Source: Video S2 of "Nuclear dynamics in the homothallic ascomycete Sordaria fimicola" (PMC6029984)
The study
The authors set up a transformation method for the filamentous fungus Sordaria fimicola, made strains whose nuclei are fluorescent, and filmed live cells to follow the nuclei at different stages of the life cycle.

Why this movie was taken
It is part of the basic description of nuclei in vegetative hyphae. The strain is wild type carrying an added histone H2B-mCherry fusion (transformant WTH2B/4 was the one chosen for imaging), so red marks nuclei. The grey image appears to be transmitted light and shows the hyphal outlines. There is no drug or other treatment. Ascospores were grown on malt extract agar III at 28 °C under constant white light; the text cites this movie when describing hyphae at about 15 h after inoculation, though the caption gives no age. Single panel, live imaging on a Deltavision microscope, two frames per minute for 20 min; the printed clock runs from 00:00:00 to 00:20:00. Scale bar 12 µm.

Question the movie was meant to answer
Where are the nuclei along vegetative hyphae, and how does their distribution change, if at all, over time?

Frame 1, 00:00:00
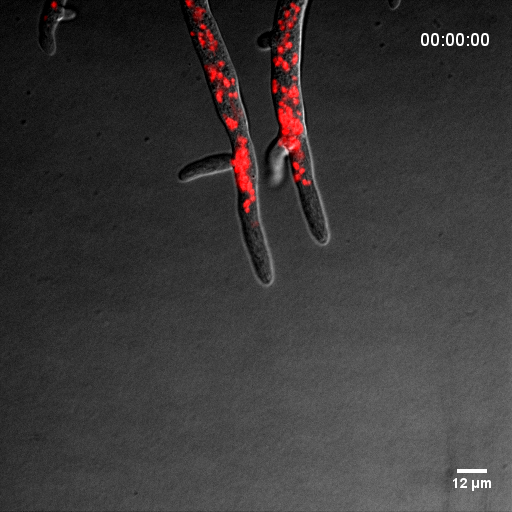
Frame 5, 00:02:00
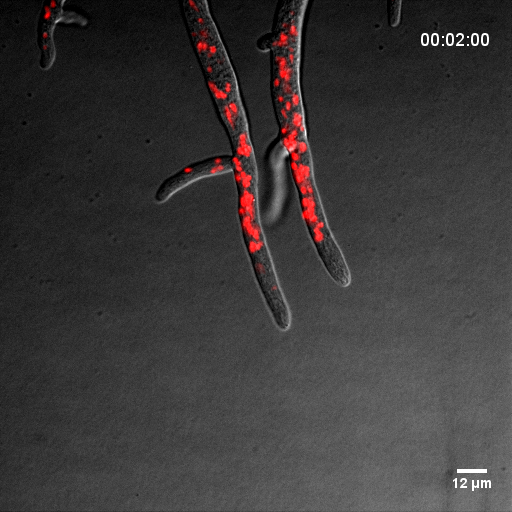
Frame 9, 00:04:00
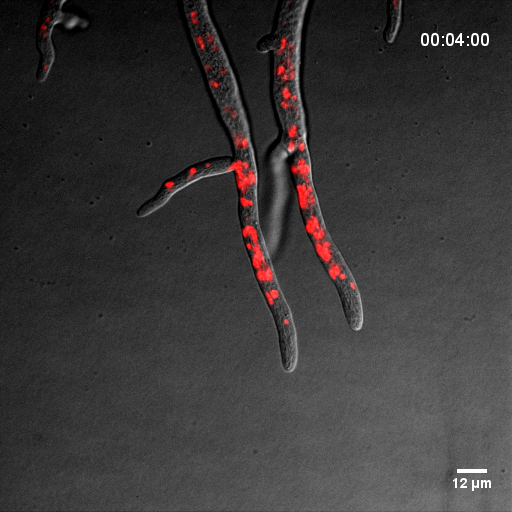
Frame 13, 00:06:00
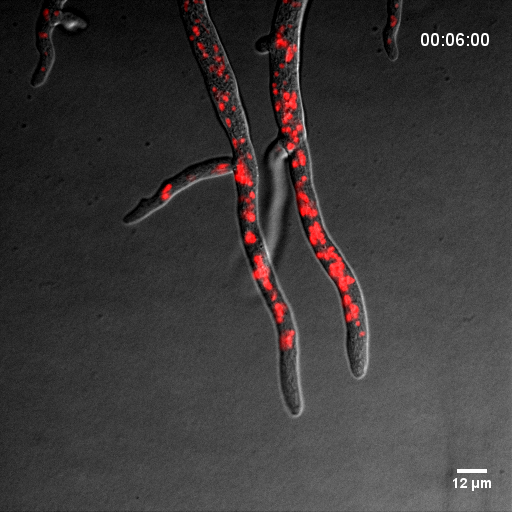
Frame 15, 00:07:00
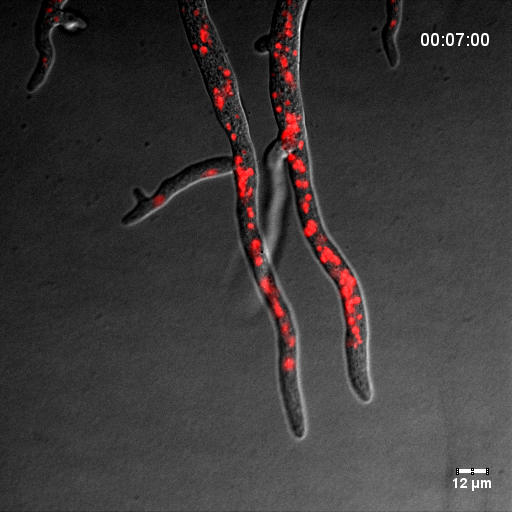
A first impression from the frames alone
Both hyphae carry a matched branch point, a step down in width and a nuclear crowd, as if recovering from one shared disturbance. Seen: at the first frame each leading hypha is wide behind its branch junction and clearly narrower ahead of it. Each has a young side branch there and its densest nuclear crowd beside it. The junctions lie at similar distances behind the two tips, about 40-50 µm, which is roughly 4-6 min of growth at the later 9-10 µm/min. The crowds then stretch out and are never rebuilt at that density. Known: in other filamentous fungi, a brief growth shock can cause apical branching and temporary narrowing. Inference: both tips may have been perturbed together just before filming, for example by mounting or light. If so, the opening crowd is a recovery state, not the steady vegetative distribution the movie was meant to show. The notes treat the crowd as a normal starting point.

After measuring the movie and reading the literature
Neighbouring hyphae branched recently; shock recovery unproven
When filming starts, both leading fungal threads (and a third beside them) carry a branch only a few minutes old and the two leaders have become thinner around it, but whether one shared shock caused this cannot be tested here, and the nuclear crowd thins out in one leader while it is rebuilt in the other.

The cause proposed by the first reader, one disturbance before filming, cannot be tested with this material: there are no earlier frames, no undisturbed hyphae and no deliberate shock. What follows is limited to two leading hyphae and one neighbour in a single movie.

The geometry is real in both leaders. At frame 1 each has a young branch, 50 and 42 µm behind the tip, about five minutes of growth, a drop in width from about 14 to 10 µm, and its densest nuclei at the junction. In the left hypha the thinning is complete slightly behind the junction.

Did they branch together? Possibly. Extrapolated branch emergence is about 3.7 and 1.9 min before filming, and 2.7 min in a third hypha, so three of three informative hyphae. No new branch is seen on the leaders in about 140 µm of later growth. A hypha in Fig. 3b also has a stub branch about 25 µm behind its tip at clock zero. Under assumed 10-20 min spreads of branch age, three this close would occur by chance 3-11% of the time. But the match was noticed after the fact, the field was chosen by the authors, the two leaders' estimates differ by 1.8 min, and the right hypha has another stub with no visible partner. The text read gives no mounting or waiting time.

Is the crowd a recovery state? The leaders disagree. In the right hypha nuclear cover falls from 58% to 46% and is rebuilt to 57% by frames 16-21, and the mass stays about 45-50 µm behind the tip. In the left hypha it declines from 62% to 36% and is not rebuilt. The split survives three thresholds and an intensity measure. Per unit length the right hypha does not fully return (84 to 64 µm² per 10 µm), because it is narrower. Against recovery, both tips already grow at about 9 µm/min with a nucleus-free zone of about 25 µm at frame 1, and the narrowing never reverses. Fig. 2b shows dense nuclei behind a clear tip with no branch in view.

The simplest account is recent ordinary branching with persistently thinner axes and the subapical nuclear mass passing the junction (about 60%). A shared disturbance remains open (about 35%). Stress-induced branching is known in Neurospora cold shock (PMC5940138), so this would be a new case of a known kind. Video S1 cannot test it. The paper text read reports only the nucleus-free tips.

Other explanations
1. Shared disturbance just before filming (mounting, temperature or light), about 35%.
For: 3 of 3 informative hyphae carry a branch aged roughly 2-4 min (the fourth, top right, is uninformative); no further branch seen on the leaders; the Fig. 3b hypha at printed clock zero has a junction about 25 µm behind a tip growing about 6 µm/min, i.e. about 4 min (eyeballed). If last-branch ages were uniform over 10, 15 or 20 min, three would fall within 2.1 min by chance 11, 5 or 3% of the time, and two within 1.8 min 33, 23 or 17%; this is post hoc and the range is assumed.
Against: L and R point estimates differ by 1.8 min; R carries another stub about 42 µm behind its junction with no partner in the visible L; L speed is flat and R's rises only about 10%; width never recovers.
2. The opening crowd is a recovery state, about 12%, counted inside rival 1. L fits it (1 of 2); R does not.
3. Focus, projection or saturation artefact, about 5%. Junctions and widths are static in all frames; the L/R split survives three thresholds and intensity. Overlap of nuclei in depth cannot be corrected in a projected image.

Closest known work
Nearest: PMC5940138 (opened, passages). Neurospora cold shock gives a long unbranched lag segment, then closely spaced apical branches, then recovery of lateral branching; apical branching is linked to disruption of the tip apparatus; a very rapid decrease in diameter is listed as a 'thin' mutant phenotype. Same: stress can change branching. Differs: no known shock here, one branch per leader near the start rather than a series, persistent narrowing, another species, no nuclei there. Left as new: only the close branch timing in three Sordaria hyphae and the two leaders' differing nuclear histories.
PMC6775453 (opened, passages): oomycete nuclei change speed and shape at branch points; no crowd or width step in the passages read.
PMC7035296 (opened, passages): Podospora network branching; no neighbour-to-neighbour timing in the passages read.
PMC5133687 (opened, passages): Neurospora hyphal review; distance of nuclei behind the tip about 12 µm in N. crassa.
PMC12387980, PMC9882835: search listings, not opened. PMC2794216 (bulk flow propels nuclei in Neurospora): not available.

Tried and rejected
Speed recovery after a shock: L flat, R up about 10%. Width recovery: none. Crowd unique to the start: true in L, false in R, and robust to threshold, intensity and measured widths. Top-right hypha: all its visible length grew during filming, so uninformative. Automatic tip tracking is noisy (about 1.2-1.5 µm residual). Branch lengths and top-left positions were read by hand. The first version of the areal fraction used a stepped assumed width that inflated R at frame 1 to 0.79; measured widths give 0.60.

